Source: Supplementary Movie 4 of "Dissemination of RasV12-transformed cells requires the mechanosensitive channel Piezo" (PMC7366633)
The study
The authors switch on oncogenes in the intestinal stem cells and enteroblasts of adult female flies, using the temperature-controlled driver esg-ts, and study how these cells behave in the posterior midgut, including whether and how they leave the tissue.

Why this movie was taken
It films cells expressing a gain-of-function Raf (Raf-gof), as a comparison for control guts and guts expressing RasV12. Transgenes were induced for 2 days at 29 °C. The gut was then dissected and kept alive in culture medium, with its ends held in grease to limit drift; the tissue may still move. Green is GFP, made in the cells manipulated by esg-ts; no other marker is shown. Single panel, confocal z-projection of a 25 µm stack. The printed clock (h:min:s) runs from about 0:08 to 4:00. Scale bar 250 µm.

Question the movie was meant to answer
Over about four hours, how do the shapes and positions of the GFP-marked cells change, if at all, and does any green material come off the gut?

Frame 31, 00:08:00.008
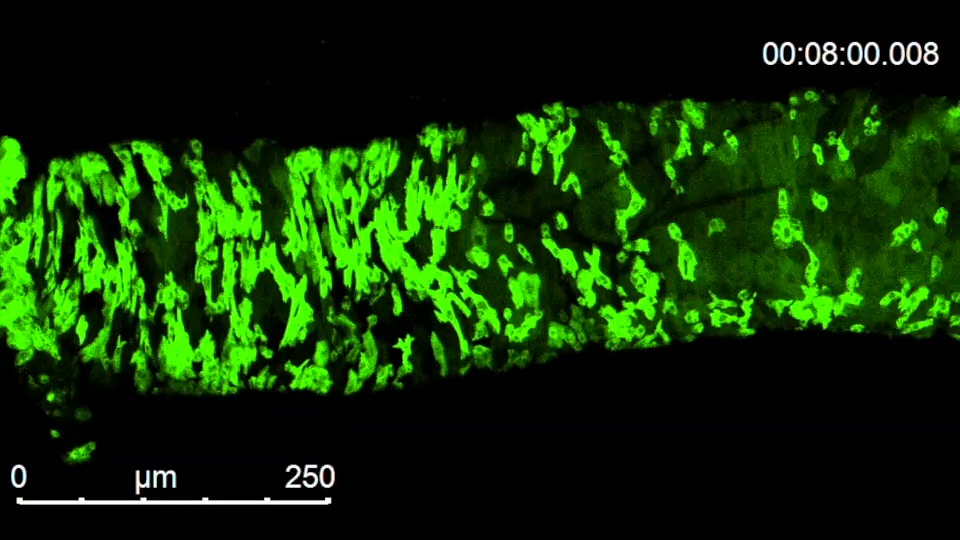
The adult fly midgut is an epithelial tube maintained by intestinal stem cells, which sit basally against the basement membrane and visceral muscle. Their enteroblast daughters normally mature into large absorptive enterocytes, while the stem cell lineage also supplies enteroendocrine cells. Here the esg-positive progenitors carry active Raf, the kinase below Ras that signals through MEK to ERK; Ras/Raf/MAPK signalling is known to drive stem cell growth and division (PMC4684324). The movie asks whether this branch alone makes the cells change shape, move or leave the tissue.

After two days of induction, the GFP-marked population is crowded but uneven. In one half of the segment, marked cells cover about 45% of the gut, roughly twice the 20-25% in the paper's control movie, and many stretch around the circumference. In the other half they cover about 22%, as in the control, in small separate groups. The stretching alone is not a Raf effect, because control progenitors are also elongated around the tube. The faint glow between the sparse cells may be GFP inherited by enterocytes, or autofluorescence.

Beside the crowded end, a row of GFP-positive bodies forms a strand leading off the gut. These could be shed cells, dissection damage, or part of another tube such as a Malpighian tubule, whose renal stem cells also express esg (PMC7093152). One frame cannot show movement or exit.

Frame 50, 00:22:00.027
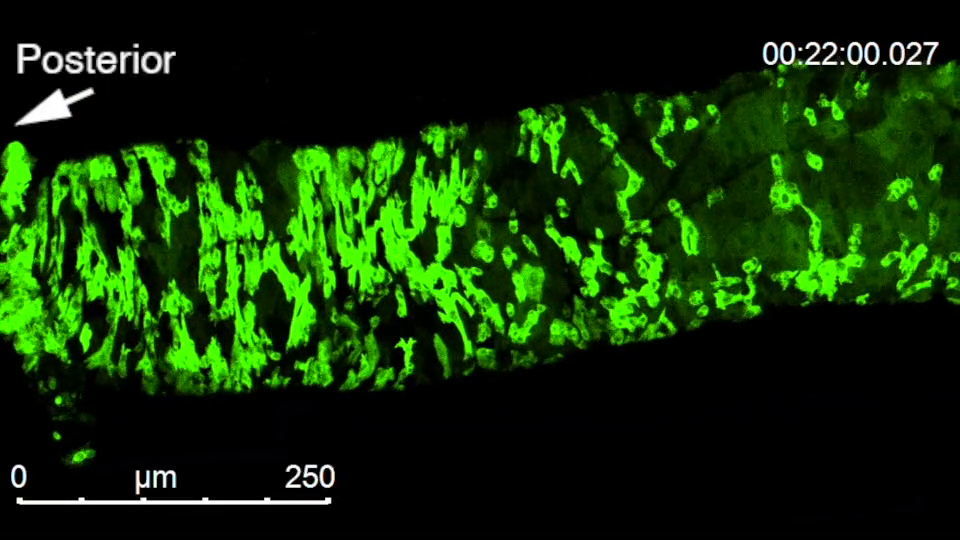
The Raf-gof progenitors hold their shapes and neighbours over these 14 minutes, while the gut itself bends. The displacement grows along the tube, from less than 10 µm in the middle to about 15-30 µm in the anterior part, always away from the side where the GFP-positive strand lies. The marked cells, the faintly glowing epithelium and the gut edge all shift the same way, and the cells keep nearly the same spacing, so this is not migration. Relaxing visceral muscle or slack in the mounted explant could be responsible; GFP alone cannot separate them.

The label now identifies the crowded half as posterior, so the excess of marked cells is greatest toward that end. Progenitors there may have been more numerous at the start or more responsive to Raf. Among the sparser anterior cells, a thin GFP-positive bridge still joins a small cluster to a larger one. Its persistence suggests a stable extension or a stretched cell, rather than rapid protrusive crawling. As the large cluster moves in from the gut edge, a small dark gap becomes visible beside the bridge, probably an unmarked spot that had been hidden at the tube's side.

No new GFP-positive body clearly leaves the gut, and the strand outside the posterior end stays nearly in place. Any Raf-driven remodelling or exit must therefore be slower than this interval, or rare.

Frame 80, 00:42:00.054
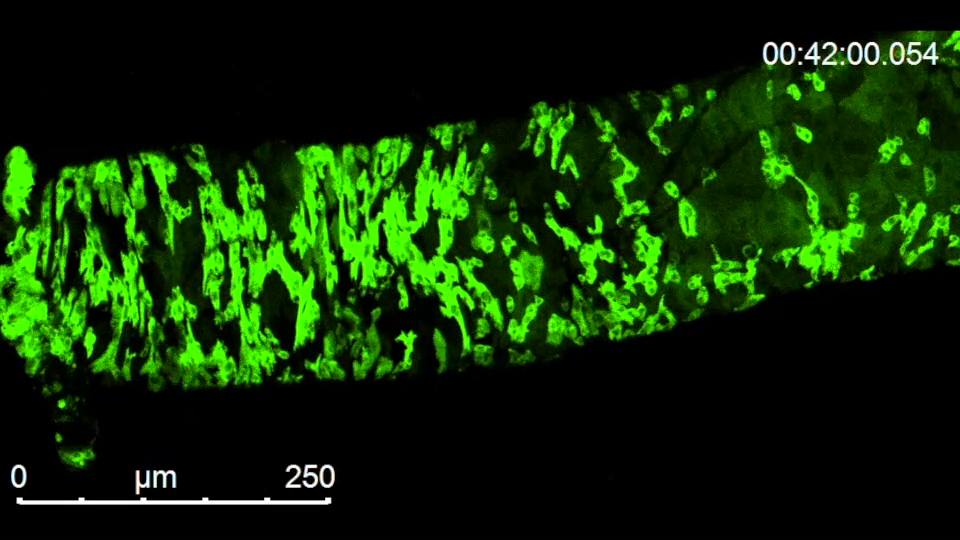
The Raf-gof progenitors stay anchored in their neighbourhoods for another 20 minutes. The anterior cells move a further 15-30 µm in the same direction, mostly as a slow drift, while the crowded posterior groups shift only 2-4 µm. The anterior gut edge moves less than the cells on the tube's face, about 10-15 µm, so the tube is probably rolling a little as well as bending, with its marked cells as passengers. The circumferentially stretched posterior cells also keep their orientation, as expected if they remain attached to their surroundings, though adhesion is not visible here.

The bridge between the anterior clusters can now be read better: it contains a cell body with a dark, nucleus-like centre, so it is at least partly a stretched cell with a thin process, which persists throughout. At the tip of a nearby branched cluster, one or two well-filled marked cells thin to a hollow outline between about 0:24 and 0:30. They may be turning or folding partly out of the imaged depth; loss of GFP or deterioration is possible.

In the strand outside the posterior end, the tip body enlarges and a faint wall about 30 µm across appears beside it within minutes. An existing structure rotating into view would explain both, though swelling of damaged tissue is possible. I see no marked cell detach from the epithelium to supply it, so it is not evidence of exit.

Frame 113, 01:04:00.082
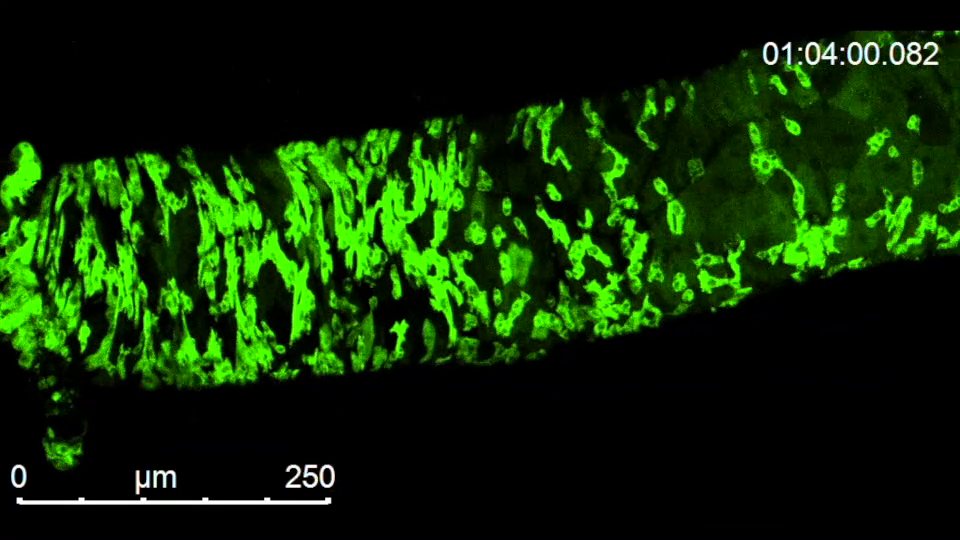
The Raf-gof progenitors still keep their shapes and neighbours after about an hour of filming, while the whole segment shifts by about 10 µm. The middle and anterior gut move 9-12 µm toward the posterior end. The posterior groups move only about 3 µm along the tube but 7-8 µm sideways, so the crowded half shortens by about 2%. Visceral muscle tone or slack in the mount could do this. The stretched bridge cell, its thin process and both clusters travel together at almost constant spacing, so the cells are not crawling. The posterior groups also remain stretched around the circumference, suggesting a sustained arrangement rather than a brief contraction.

One small exception lies among the sparse anterior cells, beside a crease in the epithelium. A faint GFP-positive fragment changes outline repeatedly, then becomes a rounded, lace-like patch by the end. It may be a weakly marked cell with large internal vacuoles, a deteriorating cell, or simply a cell tilting into the imaged depth; with GFP alone, its fate is open.

The strand outside the posterior end shifts about 10 µm, mostly in the last few minutes. The group at its tip now shows several cell-like outlines with dark, nucleus-like centres, so it is better read as cells on a tubular structure than as formless debris. I see no cell leave the epithelium.

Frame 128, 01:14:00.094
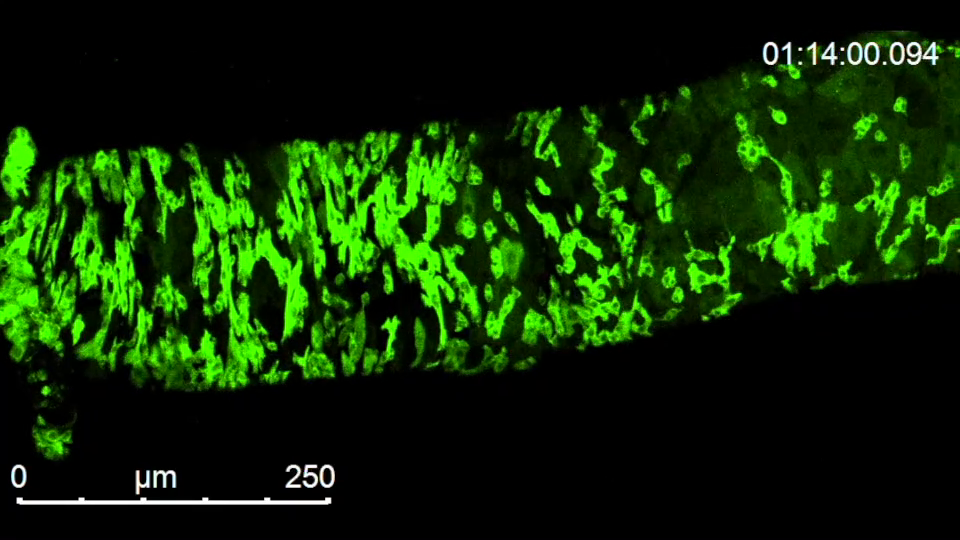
The gut rolls about its long axis in these 10 minutes, carrying the Raf-gof progenitors with it. The anterior clusters and their stretched bridge cell shift about 10 µm toward the posterior end and about 10 µm away from the strand side. The gut edge beside them meanwhile moves about 10 µm the opposite way. A tube that only slid sideways would carry its edge and face together, so the several marked cells now appearing along that edge are probably existing cells turned into view, rather than new divisions or migrants. The circumferentially stretched posterior cells keep their pattern and shift only a few micrometres.

The small changes are at single-cell scale. The anterior lace-like patch shrinks to a compact body within minutes, which fits rounding or deterioration, or tilting out of the imaged depth. At the tip of the branched cluster, the thin-walled, dark-centred outline becomes clearer, then faint again. Filled marked cells were seen there earlier, so this is probably the same group partly out of depth rather than a new bleb; the cluster keeps its shape.

The strand outside the posterior end drifts about 10 µm and shows more of its nucleated tip cells, as rotation would also do. I see no cell leave the gut.

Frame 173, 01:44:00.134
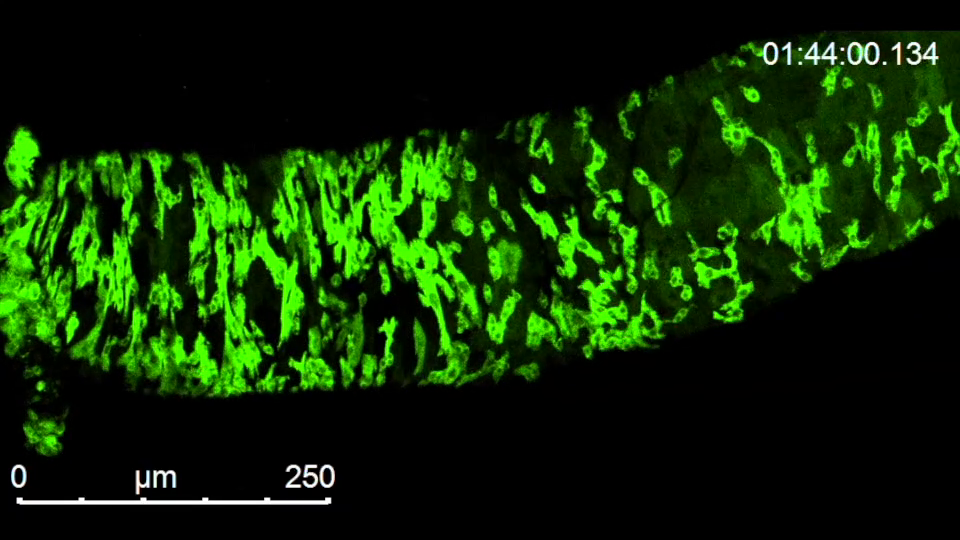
The gut keeps bending and rolling, while its Raf-gof progenitors keep most of their local arrangement. Over 30 minutes the anterior cells move away from the strand side in stops and starts, about 15-20 µm around the bridge cell and more than 30 µm at the anterior end of the view. The posterior groups barely move. In the middle of the gut both edges shift 5-10 µm toward the strand side, yet the marked cells on the tube's face hardly move. Cells and outline therefore part company here, as expected of rolling and not of a simple slide. The bridge still spans its two clusters at nearly constant length, which argues against crawling.

At the branched cluster's tip, the faint outline fills in again and ends as a bright, thick-rimmed rounded profile like neighbouring cell bodies. A marked cell turning back into the imaged depth is the likeliest reading; a vacuole is less likely. The last broadening of cells along the anterior gut edge is partly tissue motion during the scan, so it need not be spreading.

Outside the posterior end, the strand's faint wall becomes less distinct as its tip group grows to about five cell-like outlines. No cell visibly leaves the epithelium to join it, so these were probably rotated into view.

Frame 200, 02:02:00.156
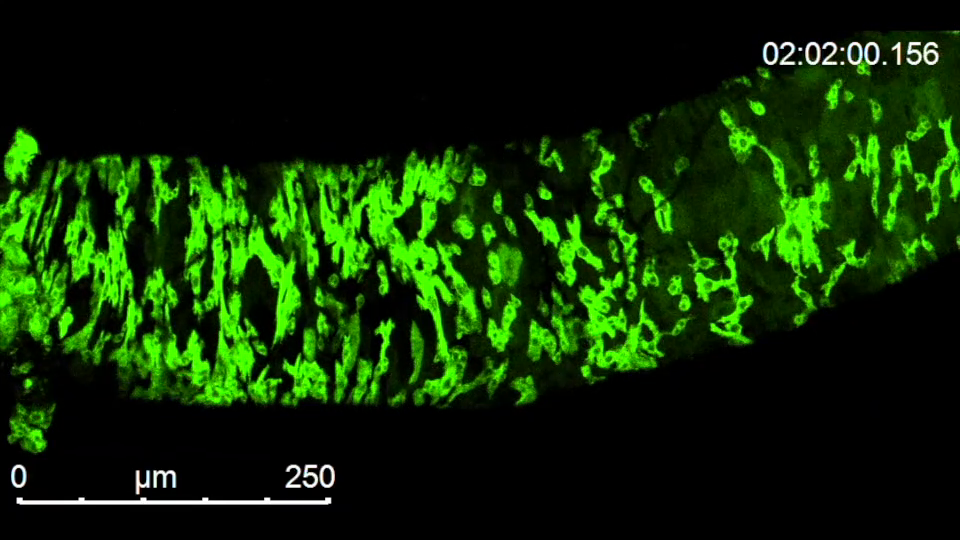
The gut outline now swings back strongly, and its Raf-gof progenitors follow only in part, so the tube is rolling as it moves. The edges of the middle and anterior gut shift about 10-25 µm toward the strand side, starting within the first few minutes. Marked cells on the tube's face move only about 2-6 µm in the middle and 6-11 µm in the anterior part, and posterior cells drift about 4 µm the other way. An early, momentary shearing of the branched cluster, followed by recovery, is a scanning artefact of moving tissue; it fits a brief visceral muscle twitch, though muscle is unmarked.

The bridge cell and its process still join both clusters. Beyond the larger cluster, marked cells along the gut edge unfold into longer chains as that edge moves outward. The gap between outline and cell movement means fresh surface is being turned into view, which explains this better than cell extension. The rounded profile at the branched cluster's tip persists with a rim like neighbouring cell bodies, favouring a marked cell.

The strand outside the posterior end shifts about 10 µm, and its tip now shows ring-like cells with clear dark centres. These look like cells of an attached tube, perhaps a Malpighian tubule. I see no cell leave the epithelium.

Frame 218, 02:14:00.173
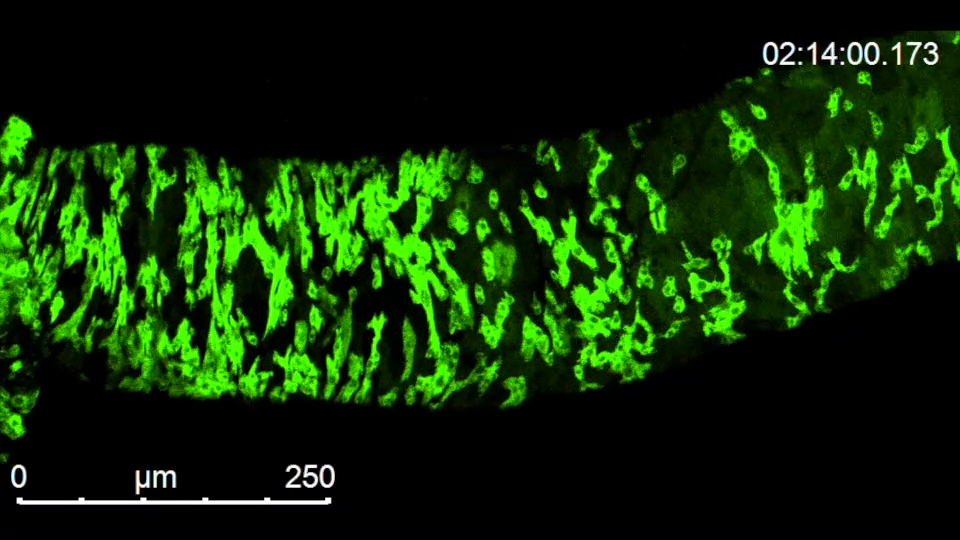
The Raf-gof progenitors keep their shapes and neighbours as the explant shifts again, but now the posterior tube moves most. Over 12 minutes its crowded groups travel together about 12 µm away from the strand side and 5 µm along the tube, away from the anterior end. The bridge cell and its two clusters move only a few micrometres. Because the circumferentially stretched cells keep their spacing and orientation, the moving unit is the tissue, probably as its held end settles or muscle tension changes.

Along the posterior flank, more blurred marked cells come into view, which fits slight rolling better than growth. The chains beside the large anterior cluster keep their full length, so what the roll exposed has not been withdrawn.

A crease in the unmarked epithelium borders the sparse anterior region. Between about 2:10 and 2:12, the beaded row of marked fragments on its anterior side largely disappears, while marked cells on its posterior side become more complete. A fold tipping over would hide one side and expose the other; real cell movement across it in two minutes is unlikely.

The strand shifts roughly 15-20 µm with the posterior end and is partly leaving the view, so its cells are becoming harder to follow. No progenitor visibly exits the epithelium.

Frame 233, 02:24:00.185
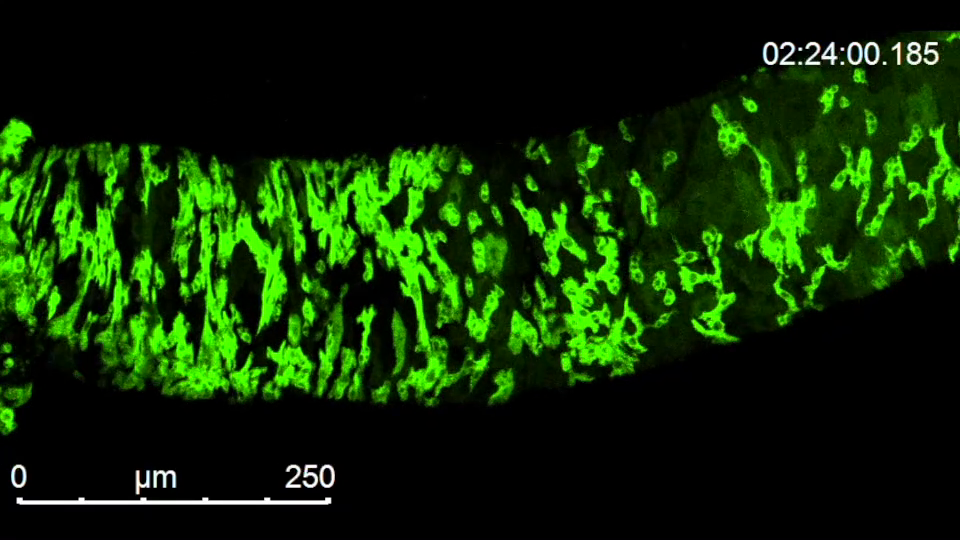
The Raf-gof progenitors still ride with the tissue. Over these 10 minutes the middle and anterior gut creep about 7-8 µm toward the posterior end, while the posterior groups shift about 5 µm, so the tube may be shortening slightly, perhaps through muscle tone or slack in the mount. The bridge cell and its clusters keep their spacing, as expected from carriage rather than crawling.

At the crease bordering the sparse anterior region, the chain of marked cells on the posterior side broadens in one step at about 2:20-2:22. Several cell bodies with dark, nucleus-like centres now sit where a narrow strip had been. Two minutes is too short for growth or division to build them, so a shift of the fold has probably exposed cells already there. The speckled filling seen at the same time lower in the cluster is tissue motion during the scan.

Nearby, a broad, dim GFP-positive cell beside brighter small ones stays unchanged. It could be a progenitor's daughter maturing into an enterocyte with inherited GFP, but GFP alone cannot confirm identity.

The strand keeps slipping out of view at the posterior end, and no progenitor visibly leaves the epithelium.

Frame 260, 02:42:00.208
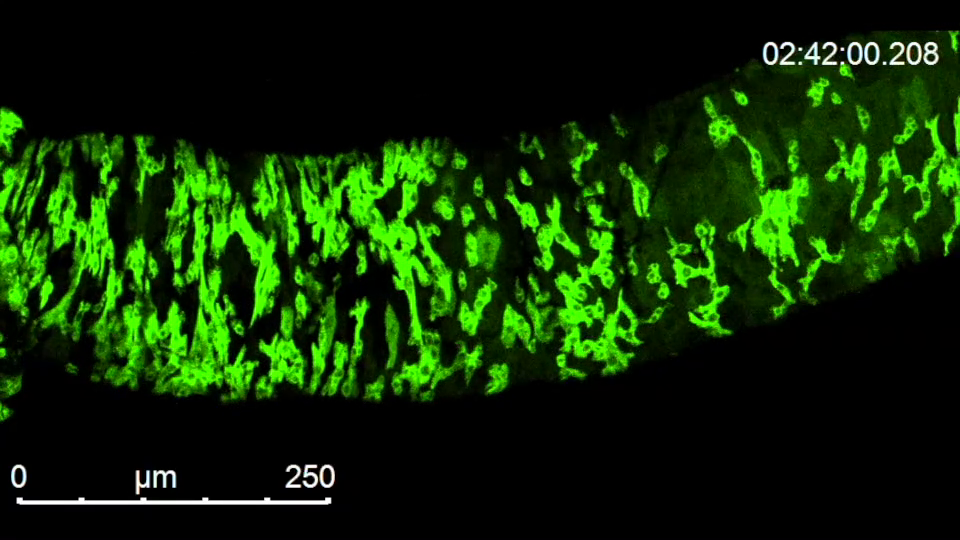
The Raf-gof progenitors again keep their places while the explant creeps about 5-7 µm toward the posterior end over 18 minutes, with a sideways shift of about 5-8 µm. The stretched posterior cells keep their orientation and spacing, so settling or muscle tone still explains the motion better than crawling.

The broadened chain beside the crease stays broad, with its separate nucleus-like centres visible throughout. The fold has therefore settled in its new position rather than springing back. Lower in the same cluster, the speckled filling clears within two minutes and gaps between cell bodies and branches are distinct again, as expected if it was motion during the scan and not fusion.

At the large anterior cluster, the small dark gap beside its junction with the bridge cell, visible since the first half hour, is still there and about 15 µm wide. The bridge cell still reaches the cluster's edge. The gap may be an unmarked neighbour or a pit in the epithelium; its long persistence argues against new cell separation.

Most of the strand has slipped from view with the tissue, and no progenitor visibly leaves the epithelium.

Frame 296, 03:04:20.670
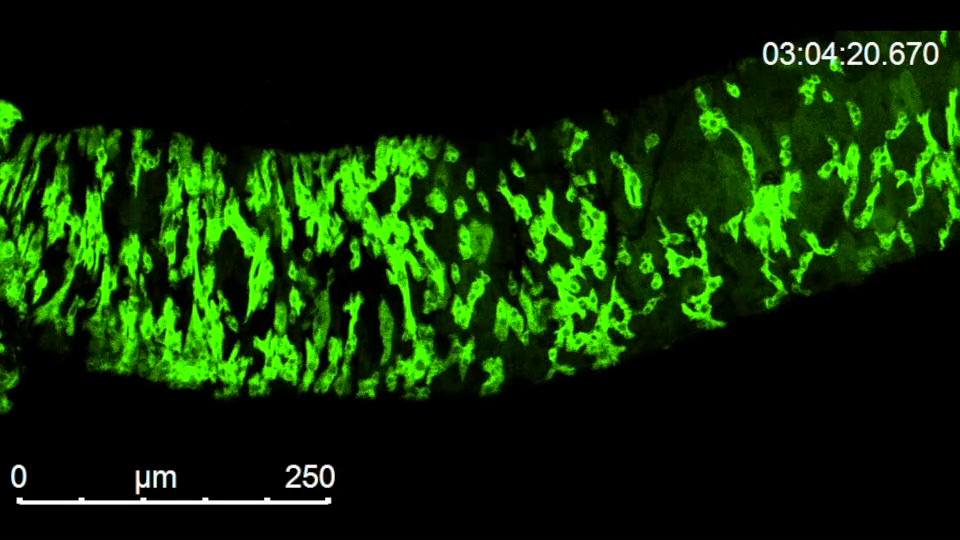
The Raf-gof progenitors still keep their places and shapes over these 22 minutes, as the tissue creeps another 4-7 µm toward the posterior end and about as far sideways. The bridge cell and its process keep their length and still reach the large cluster, so this is again transport of the tissue, not crawling. The small dark gap beside that junction is still there, while the broad, dim cell keeps its size and brightness relative to the small cells beside it, so any maturation there is slower than this.

The clearest local change comes in a single step at about 3:02-3:04. The dark crease that had cut across the chain of marked cells next to the sparse anterior region disappears, and the chain looks continuous. A fold relaxing in the unmarked epithelium would explain this; cells extending to join one another is less likely so quickly.

Along the posterior flank, a small, dim GFP-positive body flickers out of view and back, then is gone at the end. Its return once already, with no free body beside it, makes slipping in and out of the imaged depth likelier than exit, though GFP alone cannot rule out loss.

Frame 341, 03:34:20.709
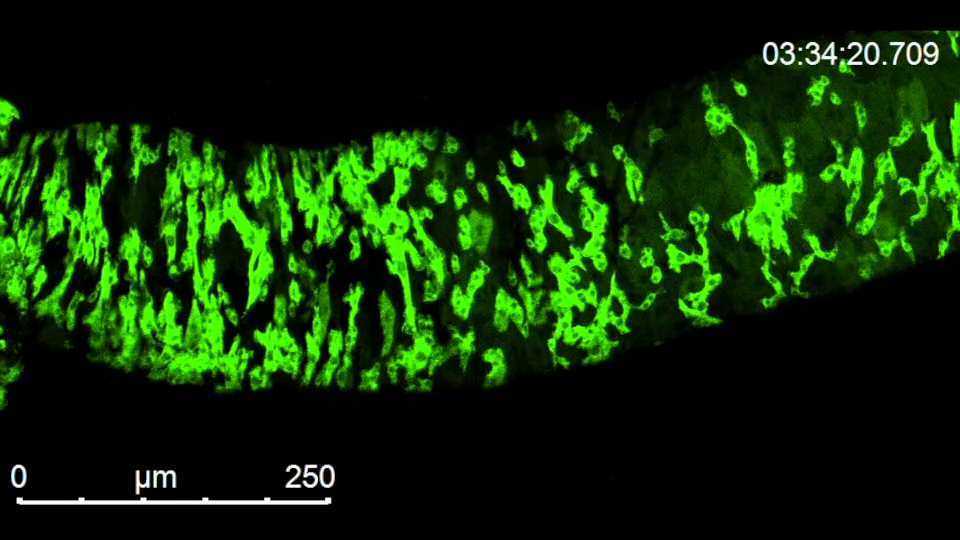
The Raf-gof progenitors stay in place within the epithelium, while the creep toward the posterior end stops in the posterior half and reverses slightly in the anterior part. Over 30 minutes the middle of the gut shifts about 8 µm sideways and the anterior clusters move roughly 3-7 µm back toward the anterior end. Drift that stops and reverses fits changing muscle tension or slack in the mount better than directed migration.

A crease in the unmarked epithelium, at the border of the sparse anterior region, fades from about 3:18 to 3:24. The elongated marked cell beside it narrows at the same time, so it probably turned as the fold flattened; active contraction is possible but less likely. The branched clusters nearby keep their feet and branches, so this change is local.

The bridge cell, its process and the dark gap persist, and the broad, dim cell is unchanged, so these are stable for at least half an hour. A few nucleated cells of the outside strand remain at the posterior limit of the view, but no progenitor visibly leaves the gut.

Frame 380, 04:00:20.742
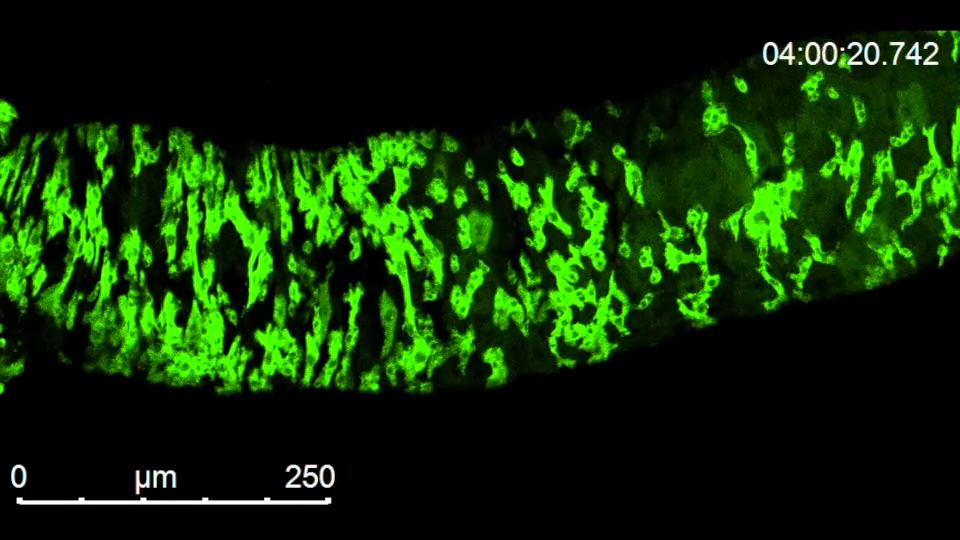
The Raf-gof progenitors end the movie much as they began, held in the epithelium while the explant shifts only a few micrometres over these 26 minutes. The bridge cell, its process, the dark gap and the broad, dim cell all persist, and the posterior cells remain stretched around the circumference. At the anterior flank, a faint, blurred GFP patch resolves within about eight minutes into several small, ring-like cell bodies and remains visible. Division would be unlikely to produce that many cells so quickly, so rolling into the imaged depth is the likelier cause.

Over four hours, then, active Raf coexists with a crowded posterior population, but I see neither sustained crawling nor a clear exit. The crowding was probably built during the two days of induction. The elongation around the tube is not specific to Raf, since control progenitors share it. The strand outside the posterior end was present from the start, moved with the gut and resolved into nucleated cells, so it is probably another tube, perhaps a Malpighian tubule, rather than shed cells. Loss into the lumen, or from regions outside the stack, could still be missed, and one gut cannot exclude rare exit.

